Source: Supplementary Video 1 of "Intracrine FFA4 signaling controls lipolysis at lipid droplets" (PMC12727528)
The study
The authors use live imaging and biosensors to ask where in fat cells the fatty-acid receptor FFA4, a G-protein-coupled receptor, is located and signals, and how this relates to lipolysis (the breakdown of stored triglyceride into free fatty acids).

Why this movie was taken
It tests the receptor's response when lipolysis is triggered, with no synthetic FFA4 agonist added. Mouse immortalized brown adipocytes, differentiated in culture, were co-transfected with FFA4-YFP (left panel, the receptor) and Halo-mGo (right panel, an engineered mini-G protein probe that moves from the cytoplasm to active, Gi/o-coupled receptors). Both panels show the same field in greyscale, imaged simultaneously by HILO (highly inclined thin illumination) microscopy. Cells were stimulated with 10 µM isoproterenol, a β-adrenergic agonist that induces lipolysis; the frame of addition is not stated. One frame every 30 s, 31 frames; playback 5 frames per second. No clock or scale bar is visible.

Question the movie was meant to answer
Does the distribution of the mini-Go probe change after isoproterenol, and if so when and where relative to FFA4?

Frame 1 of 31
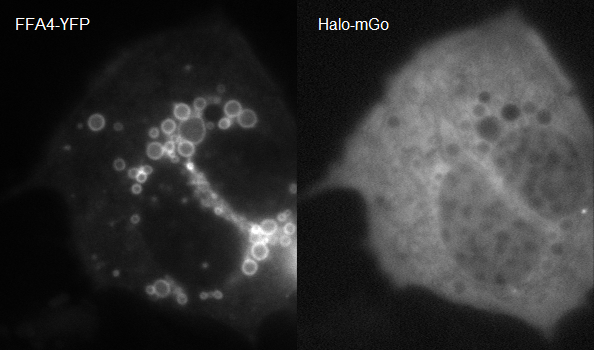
This brown adipocyte stores triglyceride in lipid droplets and carries a receptor, FFA4, that senses the long-chain fatty acids released from that store. In adipocytes generally, isoproterenol acts through β-adrenergic receptors, Gs, cAMP and PKA, which frees and activates the lipases at the droplet surface. FFA4 is known to help fatty acids restrain further breakdown (PMC10391665), and coupling to Gi/o, by lowering cAMP, is one likely route. The experiment asks whether the cell's own released fatty acids activate FFA4, and on which membrane.

Most of the visible FFA4 is inside the cell. FFA4-YFP outlines round bodies of many sizes clustered beside two large nuclei and fills the narrow strip of cytoplasm between them, while the cell edge is only faint. The larger bodies exclude the mini-Go probe, as lipid droplets would, though no lipid dye confirms this. A receptor that spans the bilayer seven times should not fit in a droplet's single phospholipid layer (PMC12687460), so it probably sits in ER or other membrane wrapped closely around the droplets.

Halo-mGo is spread through the cytosol and is weaker in the nuclei, with no clear rings matching FFA4. It is already somewhat brighter in the near end of the strip and at a small cluster beside the lower nucleus, where thicker cytoplasm or weak basal activity could hold more probe. Little of the receptor therefore appears to be in an active, Gi/o-coupling state, which suggests a resting baseline.

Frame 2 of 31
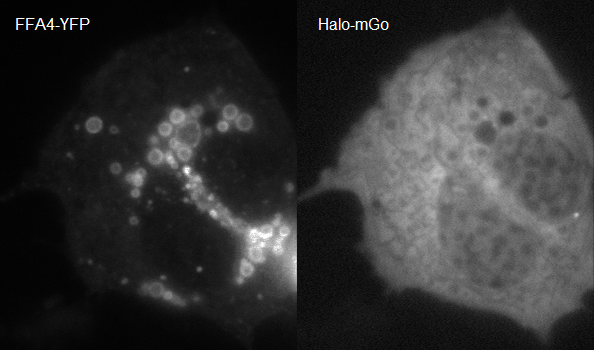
The receptor system still looks at rest 30 s later: Halo-mGo remains cytosolic and has not gathered into distinct rims around the FFA4-coated bodies or along the cell edge. Either isoproterenol has not yet been added or acted, or too little fatty acid has reached FFA4 for recruitment to show above the free probe.

FFA4 keeps its distribution, around the same droplet-like bodies and in the strip between the nuclei. Many of its rims look softer and more filled-in, and small receptor-bearing puncta appear beside the strip. Because bodies across the whole cell change together, a small shift in focus explains this better than receptor moving or droplets shrinking from lipolysis.

The mini-Go probe also looks more mottled in the cytoplasm, with small dark patches that are probably organelles excluding it, perhaps the mitochondria abundant in brown adipocytes. These do not match the FFA4 rings, so the texture is not evidence of receptor activation.

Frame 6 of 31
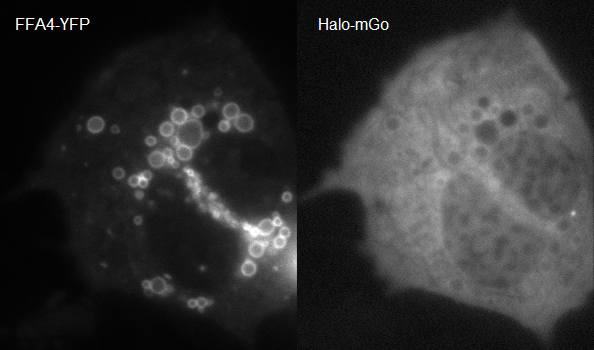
FFA4 shows no sustained sign of switching on over these two minutes, although the probe flickers. At about 1 min Halo-mGo briefly forms faint rims on FFA4-coated bodies in most of the cell, then loses them over the next 30–60 s and ends with its starting cytosolic distribution. The receptor's own rims are re-sharpening at that moment, so a different optical depth probably explains the flicker, but a short, weak pulse of receptor activity cannot be excluded. Either isoproterenol has not been added or acted yet, or the β-adrenergic–PKA–lipase cascade has not delivered a lasting supply of fatty acid to the receptor.

FFA4 keeps its place around the same bodies, whose rims are crisp again while the cytosolic mottling fades, as expected after a focus shift. The larger bodies keep about the same size, so little of their triglyceride can have been broken down, while smaller ones near the lower cell margin shift slightly, probably by ordinary organelle movement.

The darkest body, near the upper nucleus, excludes mini-Go yet has no clear FFA4 rim, and a smaller one above the upper cluster looks the same. Receptor-bearing membrane apparently does not wrap every such body.

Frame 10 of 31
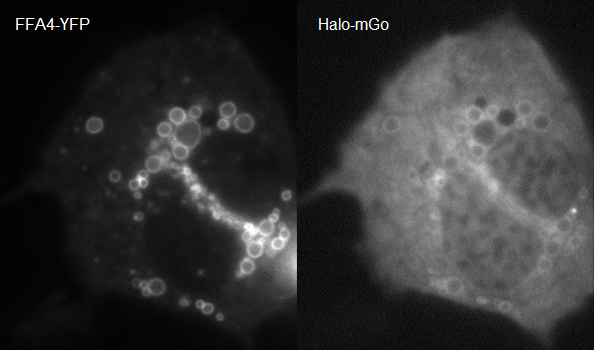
FFA4 is now switching on at the membranes around the droplet-like bodies. Halo-mGo begins to gather there after about three to three and a half minutes of recording, at nearly the same time on bodies around the upper cluster, near the lower margin and in the small cluster beside the lower nucleus. Over the next minute it forms progressively clearer rims around many FFA4-coated bodies and climbs fastest in the near end of the internuclear strip, while the receptor-dense far end lags.

FFA4 itself keeps its distribution and sharpness, so the probe is most likely coming from the cytosol to receptor already in place; refocusing would not explain this, and neither would bleed-through, since the brightest FFA4 membrane is not where the probe rises first. The darkest body beside the upper nucleus, which lacks an FFA4 rim, also gains no mini-Go rim, a useful internal control. No comparable enrichment appears at the cell edge.

Isoproterenol-driven lipolysis has probably released fatty acids that reach FFA4 close to their source, before the droplets shrink visibly. Gi/o signalling there could restrain cAMP locally, but this movie measures neither fatty acids nor cAMP.

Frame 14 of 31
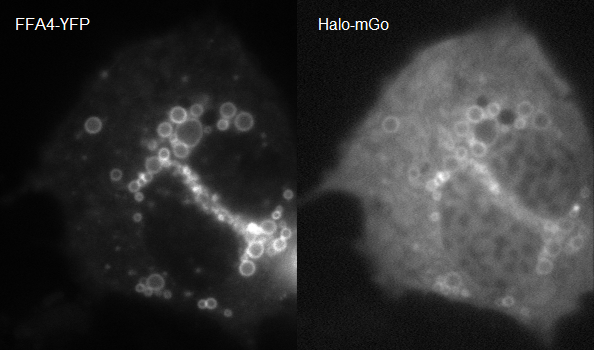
FFA4 activation around the droplet-like bodies is strengthening and spreading rather than passing as a brief pulse. Over these two minutes Halo-mGo rims sharpen on the isolated body far from the nuclei, around the upper cluster and on the bodies at the far end of the internuclear strip, while the small cluster beside the lower nucleus stays among the most strongly marked. FFA4 keeps its overall pattern, so more of the resident receptor is probably becoming active as fatty acids continue to be released. Mini-G binding can itself stabilise active receptors and so prolong the signal.

Recruitment does not simply follow receptor amount: FFA4 is densest at the far end of the strip, yet the probe is brighter in the small cluster. Local fatty acid supply or probe access may differ.

The body without an FFA4 rim still gains no probe, and the cell edge shows no clear enrichment. The larger bodies have not visibly shrunk; the small ones near the lower margin only rearrange.

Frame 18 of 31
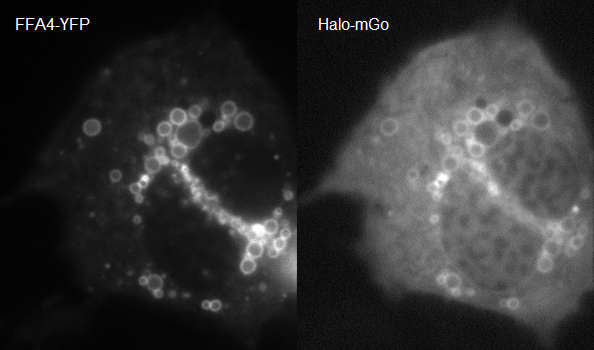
FFA4 signalling is still building on the membranes already engaged, with no sign of the receptor switching off. Halo-mGo gains contrast gradually and a little unevenly: the small cluster beside the lower nucleus, the near end of the internuclear strip and the body just below the largest droplet-like one stand out most by the end, and the bodies near the lower margin keep clear rims as they shift. Retention over several minutes fits a continuing fatty-acid supply, though probe binding may also prolong it, since some receptor–mini-G complexes take more than 15 minutes to come apart (PMC5949987).

The nuclear borders show no clear response. A thin, faint mini-Go line along the lower nucleus, beside equally faint FFA4, looks much as it did before recruitment began. The nuclear envelope is continuous with the ER and could carry some receptor, but this line is not evidence that receptor there has switched on.

The body lacking an FFA4 rim still recruits no probe, and the cell edge shows no distinct enrichment. Larger bodies keep their size, so the receptor response still precedes any visible loss of stored fat.

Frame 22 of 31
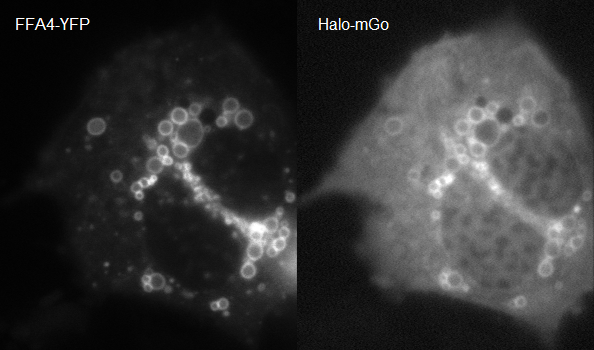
FFA4 activation is now being sustained around the droplet-like bodies, with only small local gains rather than another broad rise. Halo-mGo stays on the small cluster beside the lower nucleus and along the internuclear strip. Its rims become somewhat clearer at the strip's far end and on two small FFA4-coated bodies near the upper end, though these also come into sharper view in the receptor channel, so part of that gain may be focus.

The probe travels with the receptor. As the isolated body drifts toward the nuclei and the paired bodies near the lower margin shift, their mini-Go rims move with them, so the active receptor belongs to membrane closely attached to each body.

This probably reflects fatty-acid supply roughly balancing clearance, although probe binding or near-saturation could also hold the signal steady. The body without an FFA4 rim remains negative, the cell edge shows no distinct enrichment, and the larger bodies have not clearly shrunk.

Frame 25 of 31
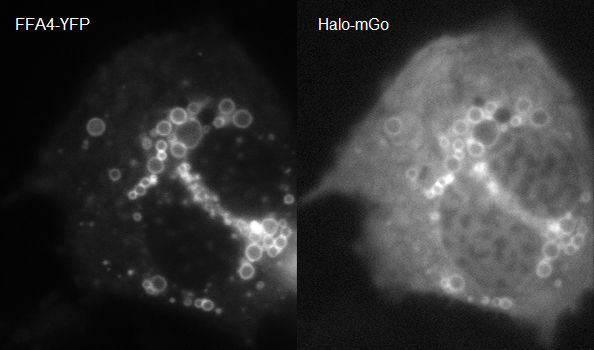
FFA4 signalling is holding at a plateau over these 90 seconds while the droplet-like bodies that carry it rearrange. Halo-mGo stays concentrated on the same FFA4-rich membranes, without a further broad rise or visible release to the cytosol, so fatty-acid supply, probe binding or both still maintain the active state.

Beside the lower nucleus, the small bodies swing from a bent cluster into a straight chain, mostly within one 30 s step, and mini-Go moves with them. Near the lower margin, the pair shifts toward the group beside that nucleus, and smaller FFA4-bearing bodies come into view in a row next to it, also marked by mini-Go. Some probably moved into the focal plane, so they need not be newly formed or newly activated. Cytoskeletal transport or tethering could drive these movements. Bodies in the chain keep separate outlines, giving no evidence of fusion.

The body lacking an FFA4 rim stays negative, the cell edge shows no distinct recruitment, and the larger bodies keep their size.

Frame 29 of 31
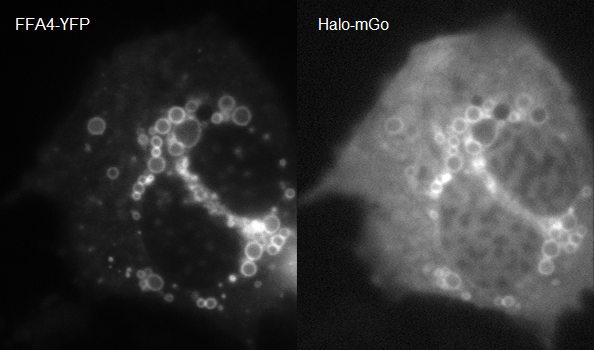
FFA4 signalling persists on the droplet-associated membranes, with no general release of mini-Go to the cytosol. The bodies beside the upper nucleus keep their Halo-mGo rims, and the far end of the internuclear strip stays strongly marked.

The chain beside the lower nucleus stays straight at first, then bends back along the nuclear border within one 30 s step, carrying mini-Go with it. This return suggests flexibly linked bodies being pulled or relaxing, probably through cytoskeletal contacts or tethers, rather than progressive fusion. Small bodies near the lower margin also rearrange.

A bright, compact FFA4 punctum becomes prominent near that margin, then appears farther along the nuclear border, if it is the same one, without an obvious mini-Go match. Several smaller compact puncta gathered beside the bodies on the other side of the lower nucleus likewise show little or no probe, whereas small ringed bodies of similar FFA4 brightness recruit it clearly. The puncta may be transport or endosomal vesicles whose receptor is inactive, or faces away from the probe. The body lacking an FFA4 rim remains negative, and the larger bodies have not clearly shrunk.

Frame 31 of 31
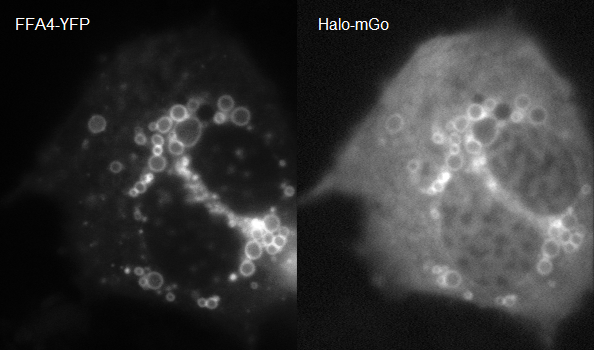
FFA4 is still active around the droplet-like bodies when the recording ends at 15 minutes. Halo-mGo stays on the internuclear strip, whose far end is among the last places still gaining probe, and on most FFA4-coated bodies, including those beside the upper nucleus. The isolated body far from the nuclei is a possible exception: its mini-Go rim is a little fainter than before, but its FFA4 rim softens too, so focus may explain it.

The chain beside the lower nucleus swings straight again in the last 30 s, still carrying mini-Go. This repeated bending fits flexibly tethered bodies under intermittent cytoskeletal pull. The bright FFA4 punctum near the lower margin stays put and still lacks a mini-Go match.

Overall, the probe moved to receptor already inside the cell and stayed for over 11 minutes, without distinct enrichment at the cell edge or clear shrinkage of larger bodies. That supports local sensing of lipolysis-derived fatty acids, but proving the link needs lipase inhibition, a vehicle control and a probe test without FFA4.

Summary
In this brown adipocyte most visible FFA4 sits inside the cell, on membrane wrapped around droplet-like bodies and in the strip between two nuclei. Isoproterenol should act through β-adrenergic receptors, cAMP and PKA to free fatty acids from stored triglyceride. Those fatty acids can activate nearby FFA4, whose Gi/o signalling could then restrain cAMP and further lipolysis.

From 0 to 2.5 min the receptor looked mostly at rest, with Halo-mGo in the cytosol and excluded from the larger bodies; faint rims flickered at about 1 min during a focus change and faded. From about 3–3.5 min the probe gathered almost together on FFA4-bearing membranes across much of the cell, fastest in the near end of the strip, and by 4.5 min it rimmed many FFA4-coated bodies. Recruitment strengthened until about 8.5–9.5 min, then roughly plateaued and persisted to 15 min, while the far end of the strip kept gaining slowly. FFA4 kept its overall distribution, so the probe most likely came to receptor already in place. The bodies rearranged, carrying the probe with them, but the larger ones did not clearly shrink. Fatty acids and cAMP were not measured.

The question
Yes. Mini-Go leaves its diffuse cytosolic pattern and concentrates on FFA4-bearing intracellular membranes, without distinct enrichment at the cell edge. Frames 1 and 6 show the baseline, frames 7–10 the onset, frame 18 strong recruitment and frames 25 and 31 its persistence. The movie answers clearly whether and where the probe moves. It answers when only partly: onset is about 3–3.5 min into recording, but the delay after isoproterenol is unknown because addition is not marked. The largest jolt in position and focus falls between frames 1 and 2 and might mark the addition, but that is a guess. The movie also cannot prove that lipolysis caused the response. That needs vehicle, lipase inhibition and cells lacking FFA4 or carrying a non-signalling mutant. Nor does the plateau prove steady activation, because mini-G can hold some receptors for many minutes (PMC5949987). Weak surface activation could be hidden by free probe.

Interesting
FFA4 amount does not predict mini-Go recruitment. The small cluster beside the lower nucleus becomes brighter with probe than the receptor-dense far strip, which at 4.5 min has made only about a third of its rise to the 8.5–10.5 min level, against about half to three quarters elsewhere, yet is still gaining at 15 min. Local lipase activity or probe access may differ; I am moderately sure of the mismatch, less of its cause. Ratio imaging with labelled lipase, then a saturating permeable agonist, would separate them.

Two bodies near the upper nucleus and upper cluster exclude the probe but never gain a clear FFA4 or mini-Go rim. They may be droplets lacking receptor-bearing membrane, or different organelles. I am confident the larger stays negative, but not of either's identity. Lipid dye, ER and perilipin markers, then correlative electron microscopy, would test this.

Compact bright FFA4 puncta near the lower margin late in the movie carry little or no mini-Go, while small ringed bodies of similar FFA4 brightness recruit it. Their receptor may be out of reach of fatty acid or probe, perhaps in transport or endosomal vesicles; I am fairly confident of the difference, not of the cause. Endosome and Golgi markers with a permeable agonist would test it. Small puncta also look more numerous from about frame 16, but the out-of-focus frame 2 shows as many, so that increase may be only focus.

